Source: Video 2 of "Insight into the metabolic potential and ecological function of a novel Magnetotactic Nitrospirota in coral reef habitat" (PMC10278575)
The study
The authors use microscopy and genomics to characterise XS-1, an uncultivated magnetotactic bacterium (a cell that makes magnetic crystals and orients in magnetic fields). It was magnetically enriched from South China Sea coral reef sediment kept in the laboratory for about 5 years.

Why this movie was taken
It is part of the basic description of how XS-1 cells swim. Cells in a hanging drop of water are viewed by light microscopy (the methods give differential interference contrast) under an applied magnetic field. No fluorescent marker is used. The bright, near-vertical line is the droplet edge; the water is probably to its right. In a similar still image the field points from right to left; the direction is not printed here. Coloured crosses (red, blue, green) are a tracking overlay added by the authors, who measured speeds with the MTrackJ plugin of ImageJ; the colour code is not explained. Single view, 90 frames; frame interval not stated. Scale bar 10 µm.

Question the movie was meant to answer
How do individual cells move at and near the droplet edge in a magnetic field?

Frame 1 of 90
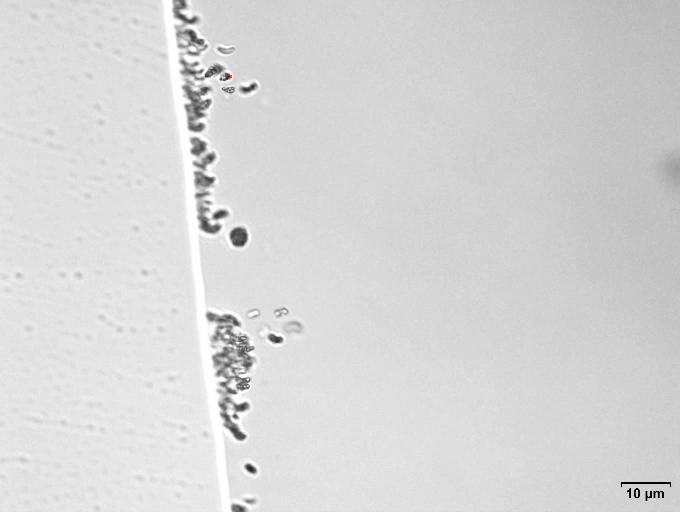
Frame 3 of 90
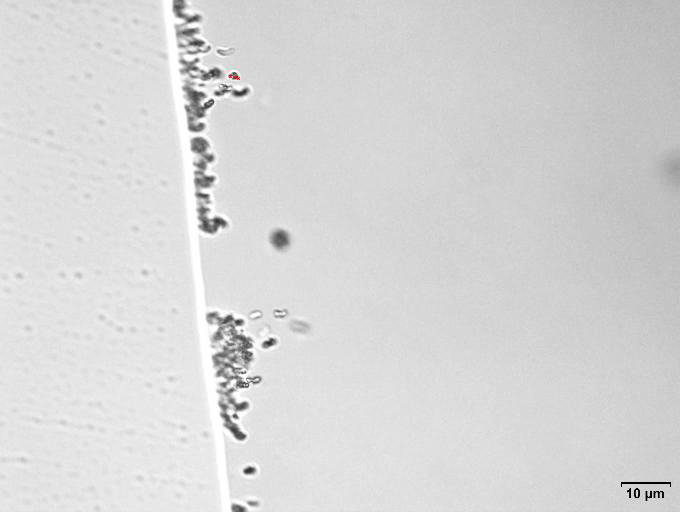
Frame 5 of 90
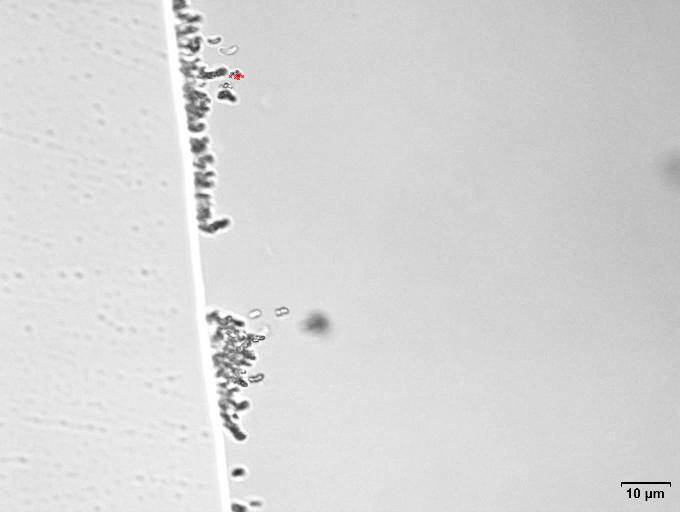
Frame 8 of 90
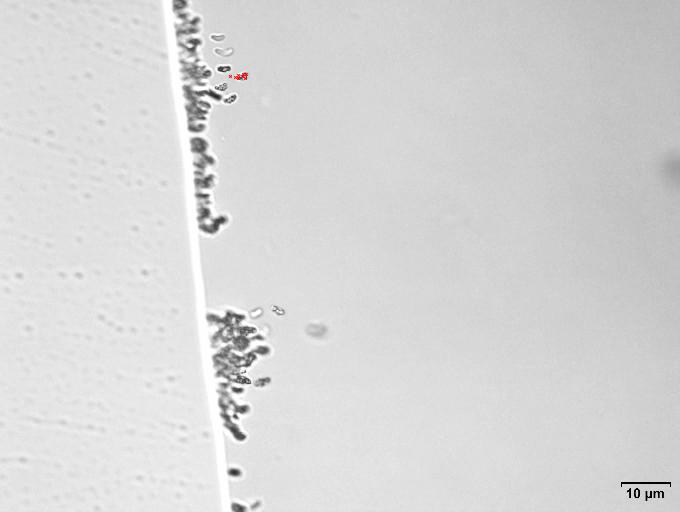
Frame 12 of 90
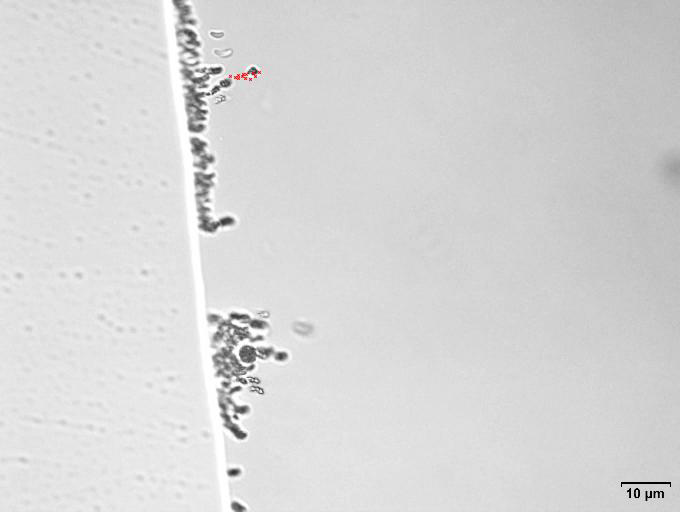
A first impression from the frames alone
One cell appears to shuttle in and out several times without returning to the edge, before finally rejoining. The notes report this cell's moves piecemeal. Joined together, they resemble an oscillation: out about 4-5 µm to frame 8, in about 7-8 µm to about frame 21, out about 4 µm to frame 27, a hold, in about 4 µm to about frame 39, a slow creep in, a small outward step to about frame 69, then a faster return to the mound by about 77. The early legs are similar in pace in both directions (about 0.6 µm per frame), unlike the slow-out, fast-in tracked cell. Known 'ping-pong' excursions return to the boundary. Repeated reversal in mid-water would instead suggest position-holding around a preferred distance, for example by oxygen sensing, with flagellar drive switching along the magnetic axis. That mechanism is inference. Depth is hidden, and identity is less certain after frame 41, when more pale cells appear.

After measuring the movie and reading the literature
Magnetic bacterium shuttles off the edge, drifting inward
One magnetic bacterium near a water-drop edge reversed its direction five times in about 75 video frames, moving out and back without touching the edge, but its turning points moved steadily closer to the edge instead of staying around one distance.

XS-1 cells collect at the edge of a hanging drop and, the authors say, leave it slowly, pause and return faster. The question was whether one pale cell near the lower mound instead shuttles several times without returning.

Two limits come first. Nothing here tests oxygen, flagella or depth. And at two of the cell's five turns no neighbour was tracked, while at its first turn the one tracked neighbour moved the same way at nearly the same speed, so stirring by the large dark body then beside them is not excluded.

The shuttling itself is real. I followed the cell in 74 of 75 frames until it merged with the mound. Its projected distance from the edge ran 18.1, 23.0, 16.1, 19.4, 11.0, 13.3 and 6.4 µm. All five turns pass a 2 µm threshold; three pass 3 µm. The kymograph is one band and the grey look is stable until the end. An automatic linker that ignored contrast did swap it with a bright neighbour, but the two look different. Drift, tracking error and estimated diffusion are far smaller than the legs.

Two parts of the first reading fail for this cell. Outward steps never exceed 1.02 µm/frame, while inward ones reach 1.79, so pace is not equal. And there is no preferred distance: outer turns shrink from 23.0 to 19.4 to 13.3 µm, inner turns from 16.1 to 11.0.

Two of seven hand-picked cells reverse at least twice by 2 µm; two reverse once and three do not. Four cells turn within frames 67-69, which hints at a shared disturbance, but they then go different ways: two inward and four outward, including two neighbours that separate. In Movie S1, 0 of 154 open-water tracks reversed, with 20 of 20 injected shuttling cells recovered. Its crowded edge was not tracked; one cell there holds position without visible reversal. So the link to the edge rests on two cells in one movie.

The best account is incomplete run-and-reverse swimming near the boundary. Flagellar switching is inferred from the roughly horizontal long axis and lack of a visible U-turn.

The paper describes single excursions only. The nearest known result is run-and-reverse of MSR-1 about an oxygen band, faster towards it; multicellular species shuttle at oxygenated interfaces. What remains new is repeated reversal in XS-1 in two cells: modest, and a new case of a known kind. Many edge cells, known timing, depth tracking and an oil-covered drop would settle it.

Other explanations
1. Bulk flow or local stirring by the large dark body or the mound: about 17%. For: A and G move in together at f8-14; A and D turn inward together at f68-69 (r = 0.66); A, B, C and D all turn at f67-69. Against: at f69-74 A and D go in while B, C, E and F go out, and D and E, starting about 26 px apart, separate to 52 px in three frames; no A-neighbour correlation is unusual under time shifts (8-33% of shifts are as strong, five pairs), though that test is weak. A static blob near the path is weak evidence because it may be stuck to glass. Untestable at f20 and f27.

2. Different cells swapping: about 5%. For: automatic linker jumped from A to C. Against: A's dark-grey look persists to f74 beside bright C; single gap at f5 bridged at steady speed.

3. Tether to the mound: about 5%. Flagellum about 10 µm could cover part of the range; the outermost point is about 15 µm from the mound front by eye.

4. Brownian motion: under 2%. Legs 2.4-6.9 µm versus 0.3-0.5 µm estimated.

5. Sliding on the sloping air-water surface and not mid-water: about 15%, overlapping with the best explanation. Depth unmeasured; near-constant defocus argues weakly against.

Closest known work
Nearest: PMC4077765 (opened): single MSR-1 cells run and reverse around an oxygen band, turn about 167°, halt about 0.12 s, and in the oxic region swim faster towards the band than away. Same: asymmetric run-reverse in a unicellular species. Differs: species, bipolar flagella, capillary, measured oxygen.

PMC11480751 (opened): multicellular prokaryotes repeatedly shuttle from an air-water interface; jumps vanish in oil; a two-state random-reversal model that in principle allows reversal before reaching the interface. Differs: multicellular, outward faster (26.6) than return (7.6 µm/s), jump-turn-return phases.

PMC7175107 (opened): review; ping-pong in a unicellular rod; axial cells reverse often without turning round; polar and axial motility can coexist.

PMC10278575 (source, opened): single excursions of these cells.

PMC8353452, PMC6142882, PMC13154873 (opened at search words): no matching excursion found. Greenberg 2005 and other cited ping-pong papers not opened.

Left as new: repeated reversal without return in XS-1, seen in 2 of 7 cells in one movie.

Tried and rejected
Cell swapping, drift and Brownian motion tested and found poor. Whole-field flow disfavoured at f69-74 only; untestable at f20 and f27, and f9 is compatible with it. Fixed preferred distance and equal pace rejected for A. An automatic S2 tracker mostly caught overlay and static marks and swapped A with C, so it gives no usable rate. An automatic track of a dark cell at f7-15 failed to show the outward move seen by eye and is not used. Absolute speeds not claimed: S1 median 1.97 µm/frame against the paper's 39 µm/s suggests about 0.05 s/frame, but S2 timing is unstated.

